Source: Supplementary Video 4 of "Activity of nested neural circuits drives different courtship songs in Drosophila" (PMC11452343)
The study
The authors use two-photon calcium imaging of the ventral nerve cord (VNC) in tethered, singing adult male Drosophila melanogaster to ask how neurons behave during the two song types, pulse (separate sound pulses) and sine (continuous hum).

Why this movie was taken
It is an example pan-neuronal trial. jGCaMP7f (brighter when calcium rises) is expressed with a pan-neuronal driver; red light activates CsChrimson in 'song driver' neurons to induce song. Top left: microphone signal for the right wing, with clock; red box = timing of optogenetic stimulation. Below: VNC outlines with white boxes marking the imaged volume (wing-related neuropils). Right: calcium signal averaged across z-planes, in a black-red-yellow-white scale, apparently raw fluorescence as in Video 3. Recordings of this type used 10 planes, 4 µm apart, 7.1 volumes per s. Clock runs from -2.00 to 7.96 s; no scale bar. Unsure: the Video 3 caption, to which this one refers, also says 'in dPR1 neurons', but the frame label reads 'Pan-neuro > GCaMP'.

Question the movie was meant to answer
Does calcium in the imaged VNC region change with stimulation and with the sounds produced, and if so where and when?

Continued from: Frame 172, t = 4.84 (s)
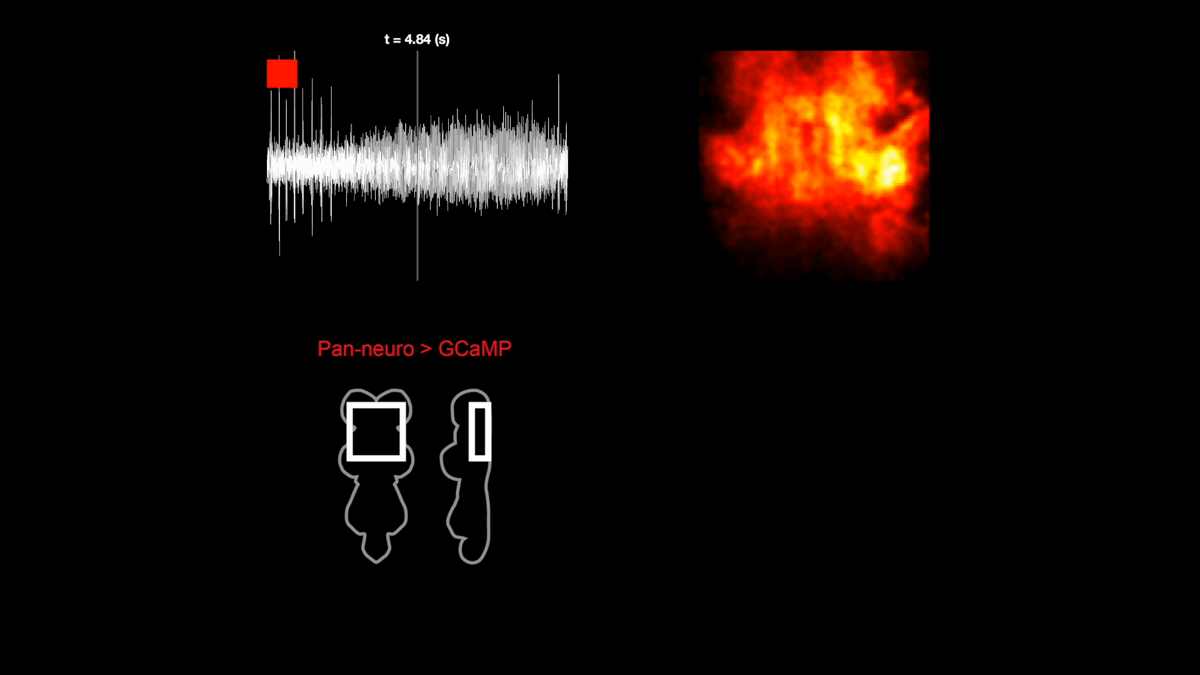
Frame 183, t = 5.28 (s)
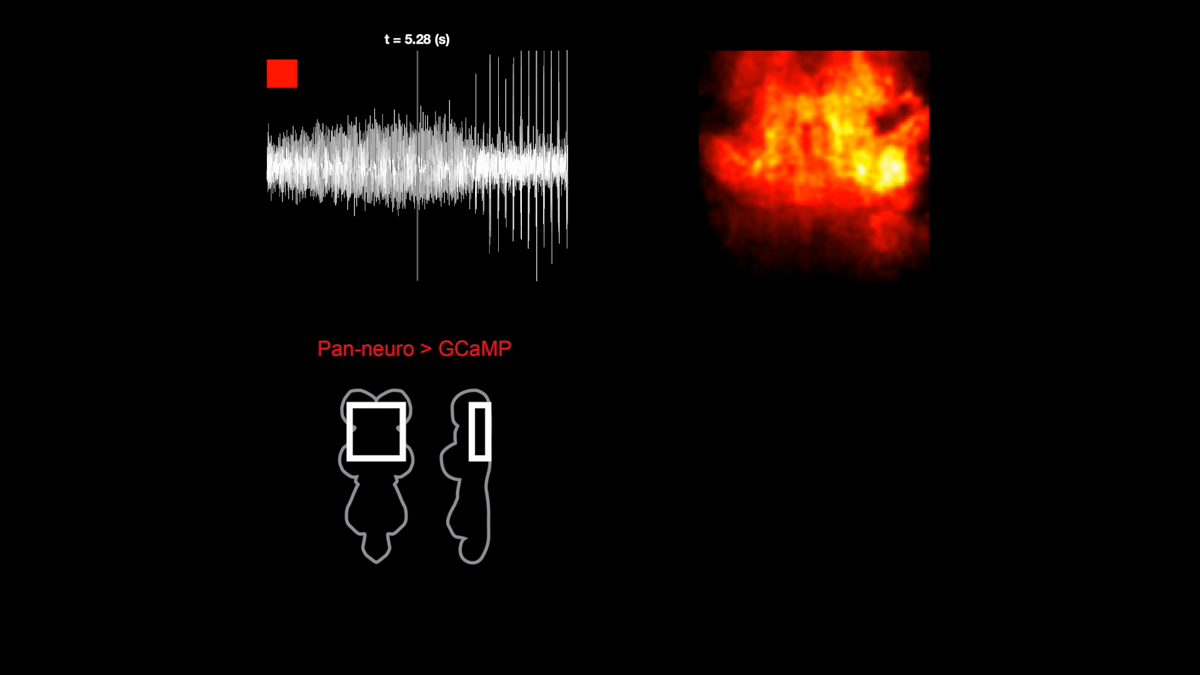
The song network holds sine through this whole interval under constant red light, and calcium in the wing neuropil stays at a high plateau with no clear event. The hum swells only slightly and remains strong at 5.28 s. jGCaMP7f stays high in the outer longitudinal bands. The posterior midline and, less strongly, the posterior lateral neuropil of the brighter side remain below their levels in the last pulse bout. The midline slips by only another 3-4% and then levels off. A low level sustained for several hundred milliseconds of hum is too long to be indicator lag alone, and suggests that neurons there are less active throughout sine, not just at the switch.

The anterior neuropil brightens by about 5%. The cord stays in register, so this is probably not sideways movement, but a change this small could be fluctuation and does not establish a sine preference.

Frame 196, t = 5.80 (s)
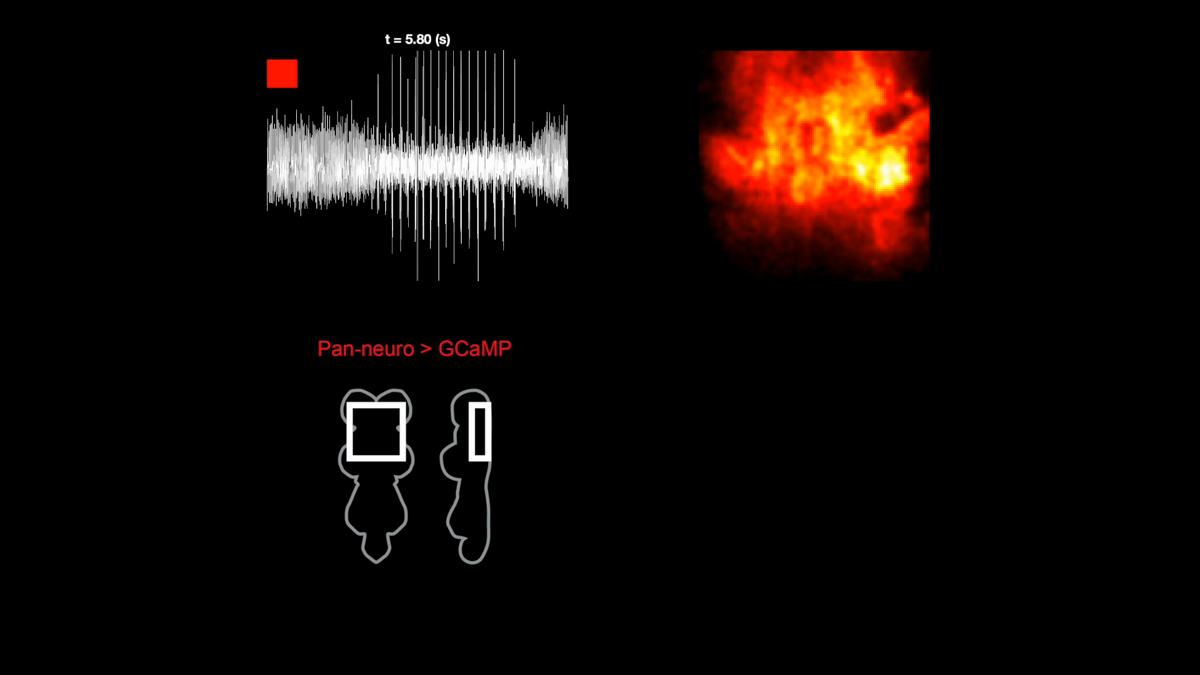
The song network flips back to pulse for a second time under unchanged red light, and the posterior midline neuropil brightens again, passing the test set by the earlier switches. The hum fades from about 5.5 s and the first pulse comes near 5.6 s. jGCaMP7f in the midline is still low up to about 5.52 s, rises clearly in the 5.68 s volume and stands out by 5.80 s. This repeated, local rise strengthens the case for pulse-preferring neurons there. With volumes 0.14 s apart, it cannot show whether they trigger the pulses or respond to them, for example through wing feedback.

The posterior lateral neuropil of the brighter side gains about 6-7% by the same 5.68 s volume, again rising with the midline. The anterior neuropil dims by about 5%, but it does so during the last of the hum, before the pulses begin, so sine-preferring neurons are a poor explanation.

The second pulse is very quiet, but it keeps the beat at about 40 ms, so the pulse-timing circuit probably restarts at its set rhythm while pulse strength lags.

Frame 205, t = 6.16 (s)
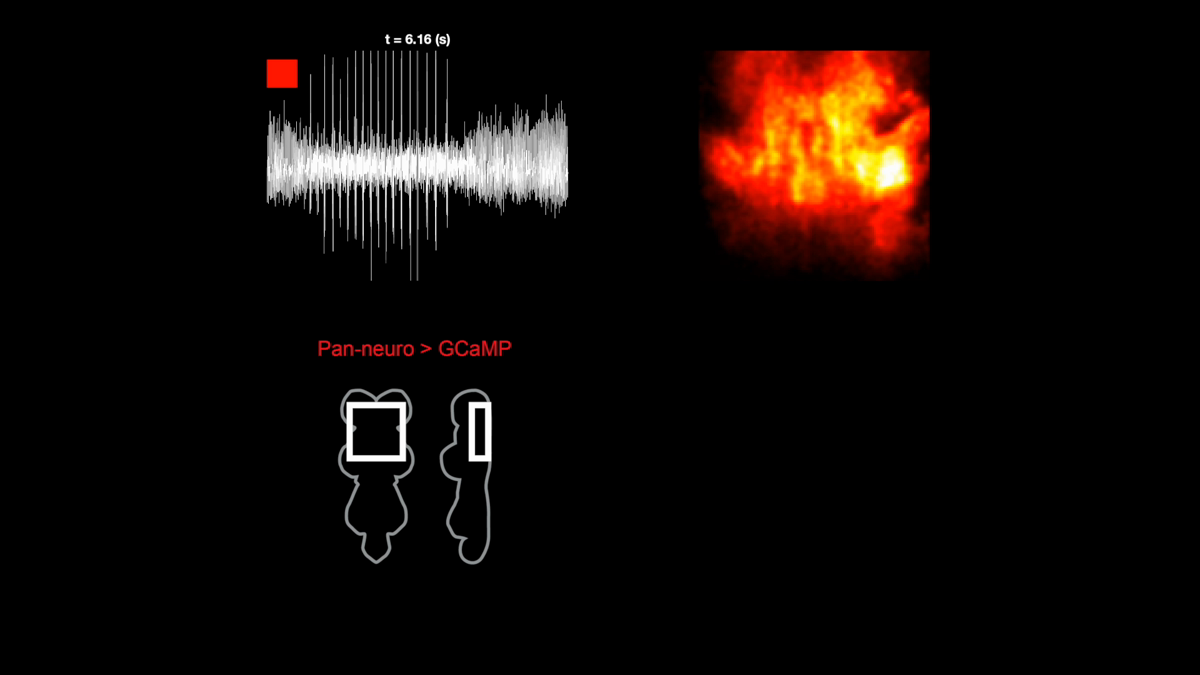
The song network holds pulse mode throughout this interval under the same red light, and the pulse-linked calcium in the posterior midline neuropil persists as the bout continues. jGCaMP7f there brightens a little further by about 6.0 s and is still high at 6.16 s, so its neurons seem to be engaged during the train, not only at the switch. The slow indicator cannot separate firing on every pulse from steady drive.

The posterior lateral neuropil of the brighter side also gains, with more of it near the top of the display scale, as in the previous pulse bout. This supports a pulse-related component on top of its shared activity. Fine texture around the midline core shifts too, perhaps through slight cord movement.

Pulses stay about 40 ms apart, then, just ahead of the cursor, stretch to roughly 45-60 ms before ending near 6.32 s. The previous bout ended similarly, so the rhythm generator probably slows before sine takes over. The hum regrows from about 6.4 s, when the midline should dim.

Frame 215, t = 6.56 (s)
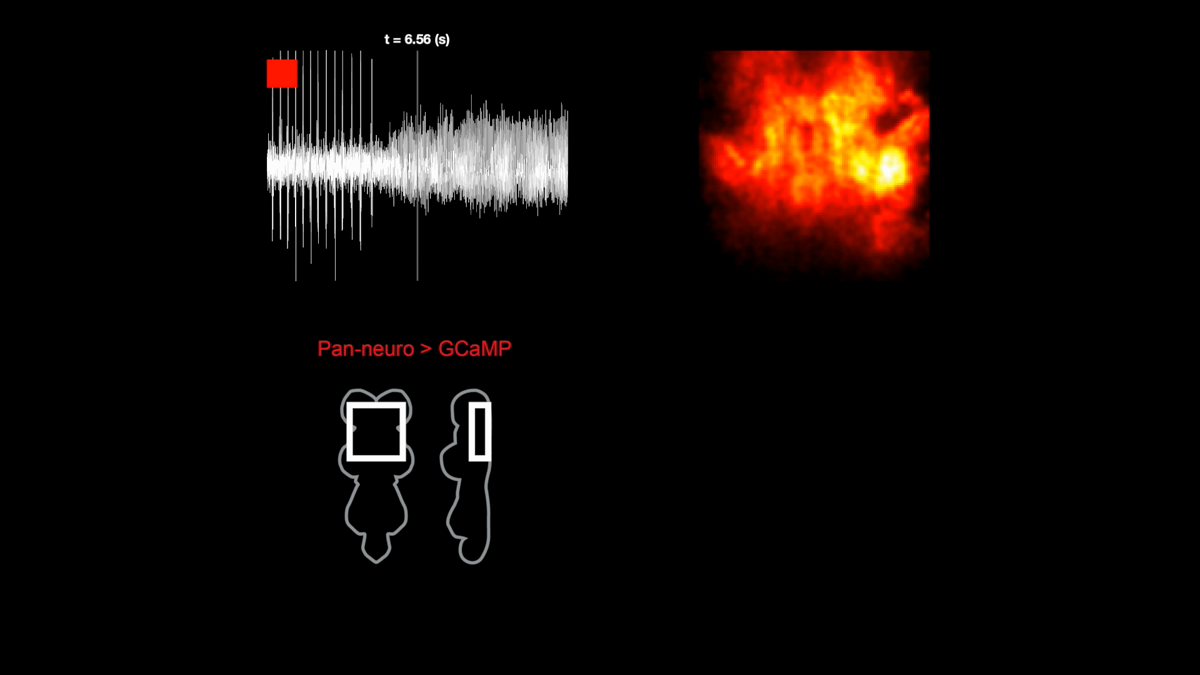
The song network switches from pulse to sine for a third time under the same red light, and the posterior midline neuropil loses calcium again, as predicted. The last pulse comes near 6.32 s, and the hum emerges at about 6.4 s and is well established by 6.56 s. jGCaMP7f in the midline stays bright through the last pulses and the brief quiet, is still fairly bright at 6.44-6.48 s and is clearly dimmer by 6.56 s. The neurons there may stop when pulsing ends, with indicator decay and the 0.14 s sampling delaying the visible fall, but a switch-off driven by the sine circuit at hum onset would look much the same.

The posterior lateral neuropil of the brighter side loses some of its brightest area yet remains high, matching a small pulse-related component on shared activity. The adjacent longitudinal band largely holds, so the circuit is again reweighted rather than shut down.

Ahead of the cursor, the hum strengthens and continues to at least 7.3 s, which should show whether the midline stays low through a longer sine bout.

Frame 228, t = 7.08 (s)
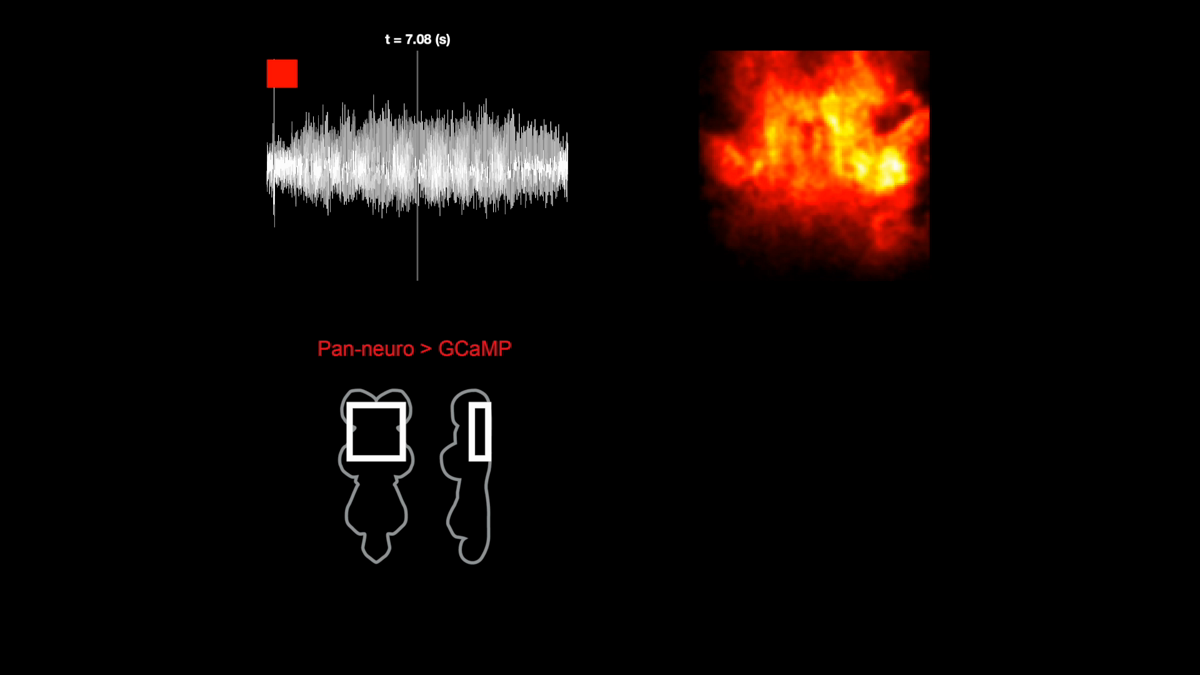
The song network stays in sine mode throughout this interval under unchanged red light, and the posterior midline neuropil stays low after its third switch-off. jGCaMP7f there dims a little further after 6.56 s and is still low at 7.08 s, about 0.7 s into the hum. That is too long for indicator decay alone, so the pulse-preferring neurons are probably kept less active during sine, through inhibition or simply loss of excitation.

The longitudinal bands on both sides and the posterior lateral neuropil of the brighter side remain high, although the brightest lateral core shrinks slightly. The lasting activity fits neurons used in both modes, with sine-preferring neurons possibly hidden among them, and makes general bleaching or fatigue a poor explanation for the local midline loss.

Ahead of the cursor, the hum weakens from about 7.6 s, with no pulses by about 7.9 s. Earlier hums also faded before pulses returned, so this may be another switch or the end of song.

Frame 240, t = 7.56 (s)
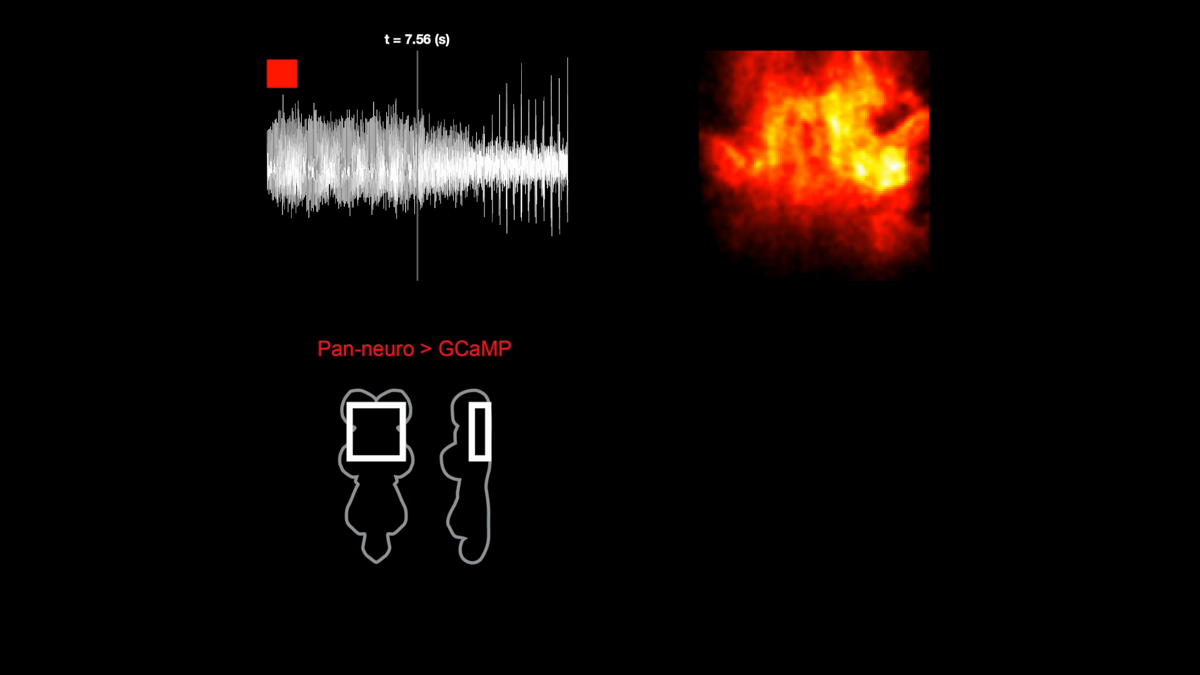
The song network is still in sine under the same red light, and the wing neuropil remains strongly active as this long hum nears its end. The hum is loud up to the cursor, now over 1.1 s after it began, and the posterior midline shows no jGCaMP7f gain. Its pulse-preferring neurons therefore probably stay less active for the whole sine bout, without a detectable build-up late in the hum, although pooling could hide a small early group.

The outer longitudinal band of the brighter side brightens by about 5% by 7.56 s, well into the hum, much as it did late in the first hum. It did not do so in the second, so activity there can vary within sine but is not a reliable sine signal. The bright posterior lateral core stays level, well below its height in the last pulse bout. Its pulse-related part is thus also held down for the whole hum, while the larger shared part persists.

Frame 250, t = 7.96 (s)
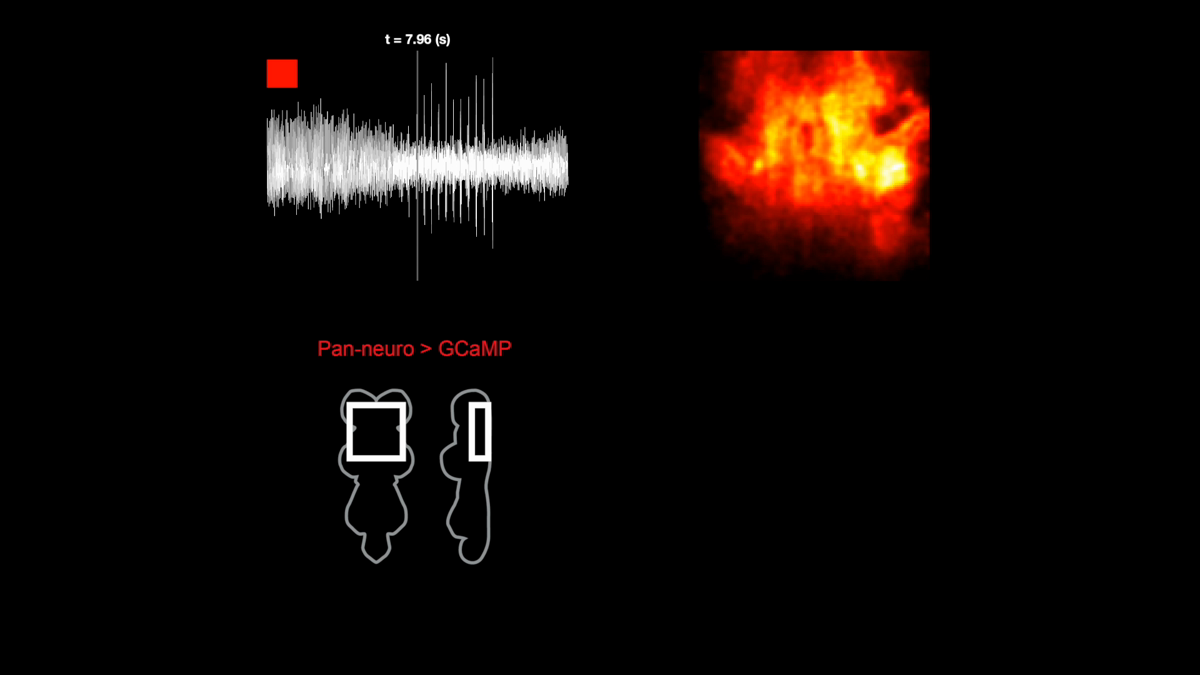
The song network makes its third sine-to-pulse switch under unbroken red light. The hum weakens from about 7.6 s and is nearly gone by about 7.85 s. Weak first pulses follow at about 7.92 and 7.96 s, about 40 ms apart.

jGCaMP7f in the posterior midline stays low to 7.80 s and then gains about 9% in the last volume, covering a little under half of the distance back to its usual pulse level. The size and timing match the first volumes of the two earlier returns to pulse, so this is very probably the same pulse-preferring neurons re-engaging, although the record ends before a sustained rise can be seen. The bright posterior lateral core gains about 4%, again in step with the midline. The outer longitudinal band of that side does not gain.

The calcium record stops with the light still on, so it cannot show whether the shared activity depends on the stimulus or on singing.

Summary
The song drivers, depolarised through CsChrimson, recruit ventral nerve cord circuits that pattern wing motor output into pulse or sine. At rest (-2.00 to about 0 s) the male is silent, and the neuropil settles slightly to an uneven baseline. Red light comes on at about 0.04 s. jGCaMP7f rises first in the anterior and longitudinal neuropil (within about 0.2 s), then in the posterior midline and posterior lateral neuropil by 0.32 s. Pulse song emerges at about 0.55 s, mostly at 40 ms intervals, while calcium builds on both sides until about 2.0 s.

Under unbroken light, the network then alternates: sine from about 2.76 s, pulse from 3.72 s, sine from 4.5 s, pulse from 5.6 s, sine from 6.4 s and pulse again from about 7.92 s. The outer longitudinal bands and anterior neuropil stay high through both modes. The posterior midline, with the inner bands flanking its dark core, falls in each hum and recovers in each return to pulse. The posterior lateral neuropil of the brighter side does the same more weakly, on top of a large shared level. Shared neurons probably sustain song, while pulse-preferring groups are re-engaged and released at each switch.

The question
Yes for both, with limits on cause. Calcium clearly rises after light onset across much of the wing neuropil (compare -2.00, 0.32 and 1.48 s) and stays high through both song types. Under constant light, part of it also changes with song. Posterior midline gain over baseline is about 85-90% in pulse (4.24, 6.16 s) and just under 60% in sine (3.28, 5.28, 7.08 s), and it is climbing again at the last pulse onset (7.96 s). The brighter-side posterior lateral gain alternates between about 100% and 80%. Stimulation alone cannot explain this alternation, and the cord stays in register, so sideways movement is unlikely to.

The shared activity cannot be assigned to light or singing, because the light never goes off on camera. No region brightens reliably in sine. Pan-neuronal pooling, plane averaging, raw fluorescence with an unknown zero level and a single trial leave cell identity and causality open.

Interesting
First, sine bouts lengthen (roughly 0.8, 1.0 and 1.3 s) while later pulse bouts last only 0.4-0.7 s after a first one of over 2 s. Slow adaptation in the pulse circuit, or gradual facilitation of sine, could shift the balance. Confidence is low with so few bouts; many trials at several light intensities would test it.

Second, pulse intervals stretch to about 45-65 ms before every bout ends, including the first, and hums fade before pulses return. Pulses restart at close to 40 ms at once, even when quiet. The pulse timer may lose excitation before sine takes over. I am moderately sure of the pattern but unsure of the cause; silencing candidate inhibitory neurons while recording wing muscles would test it.

Third, calcium rises in stages before audible song and stays high as pulses weaken after 2.1 s, so the pooled signal does not set loudness. The first, anterior stage may be song-driver axons and their direct targets, and the second local premotor and motor circuits, with steering motor neurons adjusting amplitude. Confidence is moderate for the order and low for the cells; wing video, faster cell-type-specific imaging and trials without wing feedback would separate drive, movement and feedback.

